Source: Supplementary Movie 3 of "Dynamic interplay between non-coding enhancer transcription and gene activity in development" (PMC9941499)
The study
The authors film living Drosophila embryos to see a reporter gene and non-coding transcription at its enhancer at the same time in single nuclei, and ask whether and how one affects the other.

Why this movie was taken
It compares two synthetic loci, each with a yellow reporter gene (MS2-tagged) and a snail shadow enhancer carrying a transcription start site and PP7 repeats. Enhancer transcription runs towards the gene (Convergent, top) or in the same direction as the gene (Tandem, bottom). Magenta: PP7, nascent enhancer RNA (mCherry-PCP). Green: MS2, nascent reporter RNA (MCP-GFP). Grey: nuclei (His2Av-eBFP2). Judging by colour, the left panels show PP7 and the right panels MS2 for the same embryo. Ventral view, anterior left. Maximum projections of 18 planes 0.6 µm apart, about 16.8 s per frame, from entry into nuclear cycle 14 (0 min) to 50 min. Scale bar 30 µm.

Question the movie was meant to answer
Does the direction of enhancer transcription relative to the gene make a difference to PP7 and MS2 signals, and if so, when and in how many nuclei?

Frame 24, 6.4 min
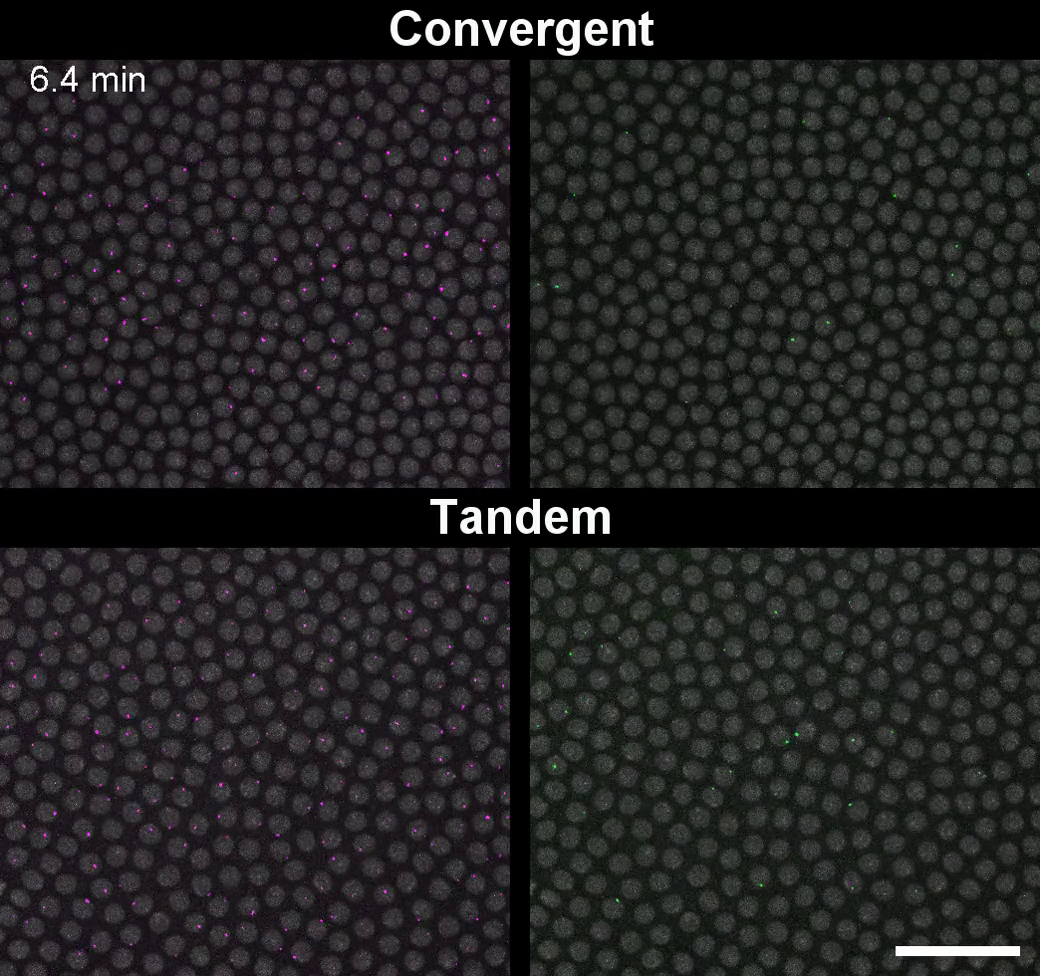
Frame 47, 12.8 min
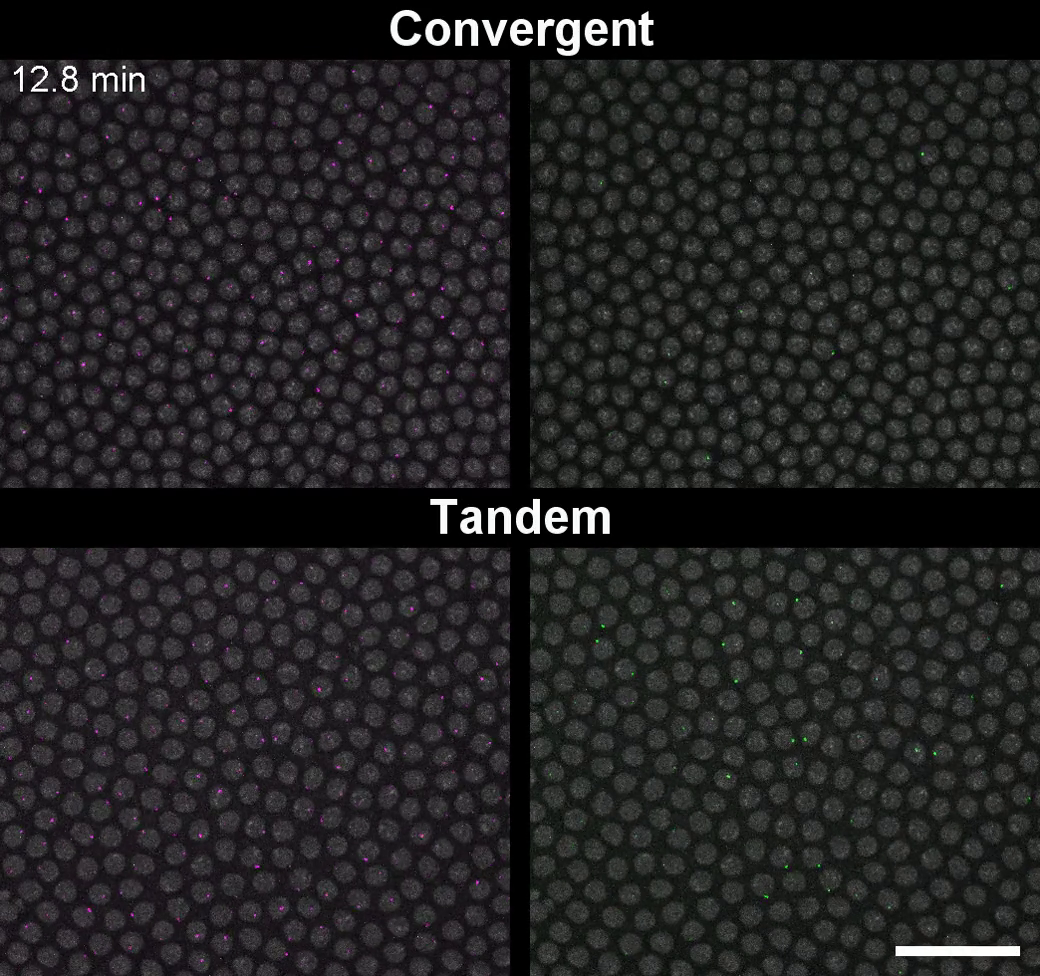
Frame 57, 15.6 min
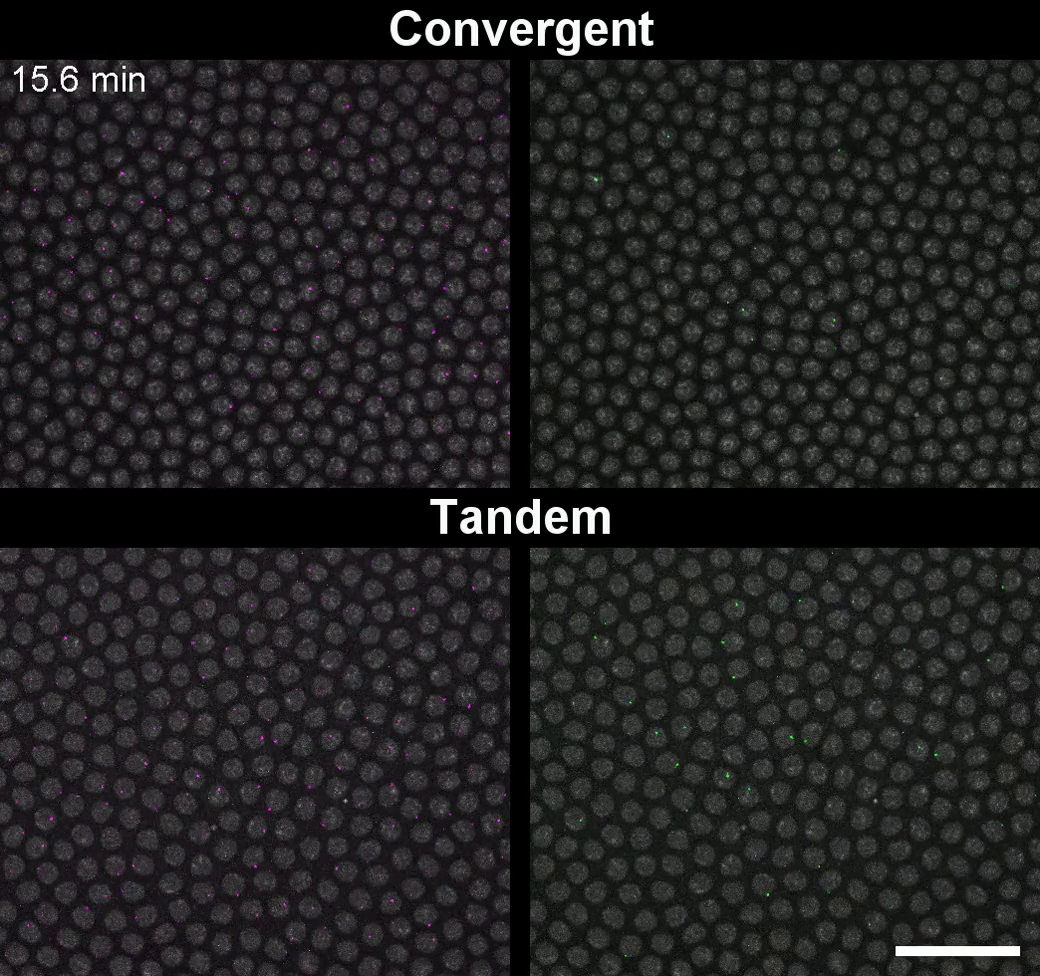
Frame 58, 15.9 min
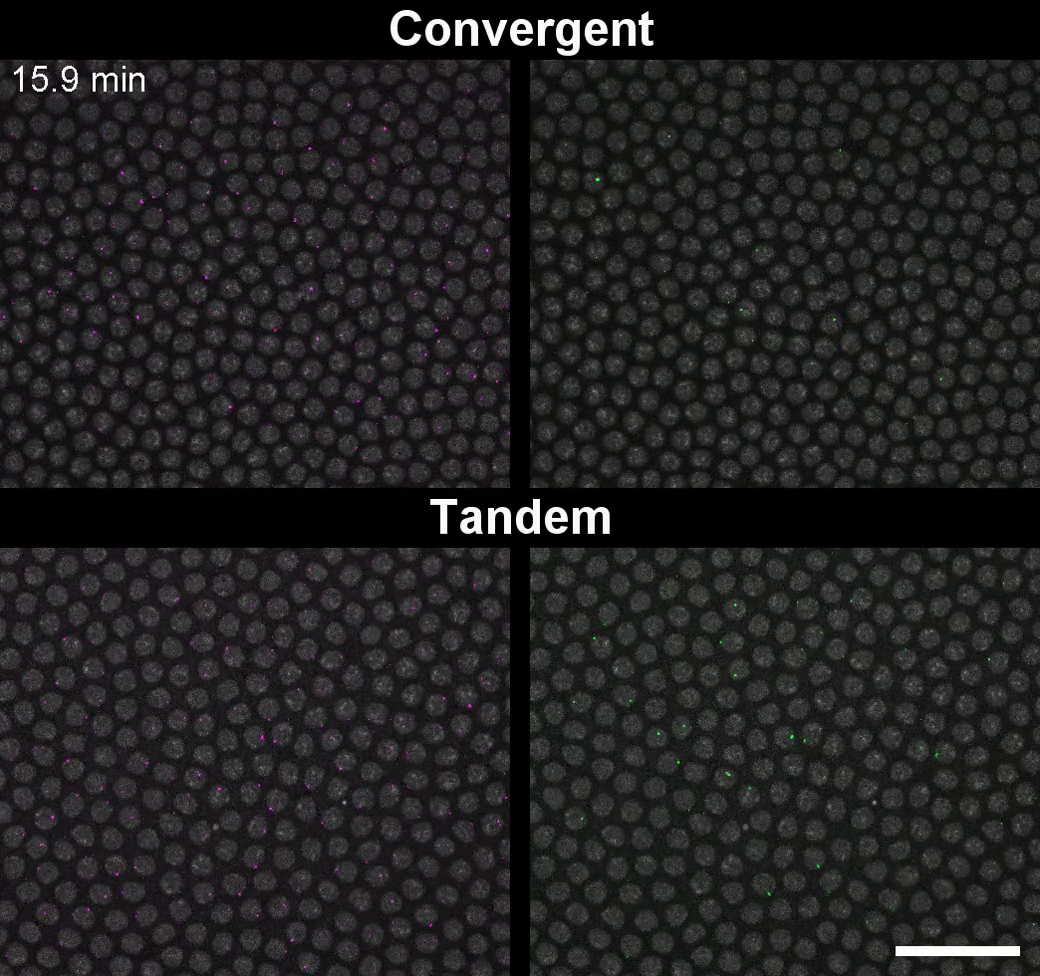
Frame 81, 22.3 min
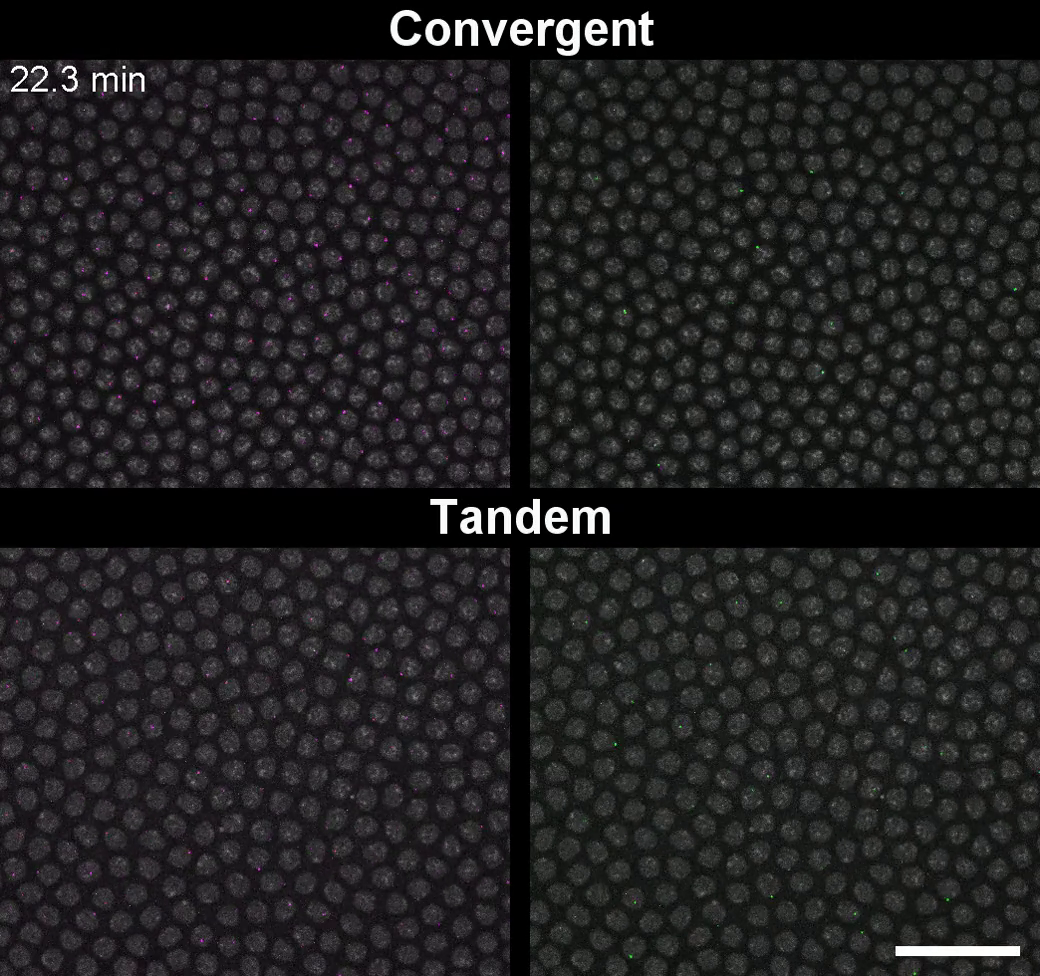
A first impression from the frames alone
Convergent loses an early PP7-MS2 association that Tandem keeps. Counts in the notes: before about 8 min, over 60% of MS2 spots coincide with PP7 in both embryos. At 11.5-16.6 min Tandem still shows 62% coincidence, with about 35% of nuclei PP7-positive, while Convergent falls to 31%, which is chance level. Inference: co-activity starts normally in both geometries, and head-on transcription then uncouples the two RNAs without making them strictly exclusive. This would be a time-dependent interference that nucleus counts alone do not show. It fits stochastic collision, or progressive loss of a shared activator state, better than a permanent block. Convergent MS2 spots are few and sister chromatids are unresolved, so confidence is moderate.

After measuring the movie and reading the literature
Gene–enhancer pairing differs by direction; loss unproven
In one embryo where enhancer and gene are transcribed in the same direction, nuclei expressing the gene also tend to transcribe the enhancer, while in two embryos where enhancer transcription runs towards the gene they tend to have less of it than their neighbours; the proposed early pairing that is later lost did not repeat in the second of those two embryos.

The first reader proposed that gene and enhancer RNAs start out associated at single loci in both layouts, and that head-on transcription then uncouples them. The decisive test, an independent embryo of the convergent layout, came out against it: in the Inward embryo of Supplementary Movie 4 early overlap is 26% against 51% in neighbouring nuclei. That is 0 of 1 replicates. Tandem exists in only one embryo, so its behaviour cannot be replicated here.

The late half of the observation is right. At frames 42-59, 27% of Convergent MS2 spots (27 tracks) have PP7 at the same locus against 59% in Tandem (62 tracks), with neighbours at 37% and 33%. Odds ratios are 0.71 and 2.56, and the difference excludes zero; against Inward it just includes zero at the main thresholds. Same-locus pairs are well separated by distance, and green does not leak into magenta.

The early half is weak. Overlaps of 60% and 63% fall at the PP7 peak, when neighbours are at 43% and 50%; Convergent rests on 17 tracks. In the reader's favour, the time change within this movie is borderline at the main thresholds and significant at low ones. But Inward does not show it, and Outward, with no head-on transcription, also loses association with time.

What is better supported is a lasting difference between nuclei. Minutes away from the MS2 signal, gene-expressing nuclei have less PP7 than neighbours in Convergent (47 nuclei) and Inward (68), and more in Tandem (88). The pooled gap, 0.22 [0.13,0.30], stayed above zero in 9 of 9 overlapping threshold-window combinations; Tandem against Inward alone failed in 1 of 9. These intervals ignore variation between embryos.

A short-term rise of about 0.08 is seen in pooled convergent types and is absent in the trans embryo. I do not claim that it equals Tandem's: Tandem shows a step that persists, not a peak, weak TSS shows none, and frames 26-49 show none in Convergent, Inward or Tandem. Read-through into PP7 could explain Tandem's step; Outward argues against it without excluding it.

The cause is untested. I infer that the gene stays active mainly where enhancer transcription is low, as the paper's model would predict. The paper plots PP7 and MS2 separately for these loci but reports same-time relations of opposite sign for hairy and Ubx BRE, so the kind of result is known.

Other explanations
Reader's progressive uncoupling by head-on transcription. For: time change within this movie, significant at low thresholds. Against: Inward shows no early association (0 of 1); Outward, with no head-on transcription, loses association with time as well (OR 4.64 [3.17-6.92] at frames 15-29 to 1.18 [0.94-1.46] at 80-109), so a falling association is not special to head-on. The paper states both units carry terminators and argues against collision as main cause. About 15%.

Read-through from MS2-yellow into same-strand PP7 in Tandem. For: PP7 excess 0.01 at -5 min rising to 0.17-0.18 from 0 to +5 min. Against: Outward has the same strand order but turns negative after MS2 (-0.07 at +5 min); terminators. No terminator-deletion test exists in these data. About 15%.

Embryo-to-embryo difference: one Tandem embryo, and intervals do not include variation between embryos. About 15%.

Thresholds, position, depth or focus: neighbours used as null and trans null argue against; about 5%. Bleed-through: excluded by MS2-only embryo.

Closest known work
PMC9941499 (source paper) is the only paper opened, in passages, not end to end. Same: these loci and movies; suppression depends on orientation; same-time PP7-MS2 relation of opposite sign for hairy and Ubx BRE. Left as new: a joint per-locus PP7-MS2 comparison for the synthetic snail Convergent and Tandem loci, with neighbours as null and by lag. Search listings only, not opened: PMC13439931 (enhancer RNA in fly embryos), PMC9311490 (MS2/PP7 alleles in trans), PMC11339919 (tandem promoter interference in E. coli). Coordinated bursting of two promoters from one enhancer (Fukaya 2016) is from memory, not found in the searches.

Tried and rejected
Noise-scaled thresholds: unusable, 286 false MS2 'spots' in Convergent frame 48; fixed thresholds used instead. All-nuclei PP7 fraction as chance: replaced by nearest nuclei. Onset-triggered averages: dips before MS2 onset in Convergent (46 events), Inward (78), Tandem (83) and Outward (395), so not specific to Convergent; PP7 excess at onset itself 0.02 +- 0.07 Convergent, 0.08 +- 0.05 Tandem, neither clear. My earlier reading of equal brief co-bursting in all layouts: withdrawn, see lag shape and weak TSS. +TSS as replicate: rejected, same embryo. Movie 7 opened but not analysed. Tests needed and not possible here: more Tandem embryos, terminator variants, raw intensities, resolved sister loci.

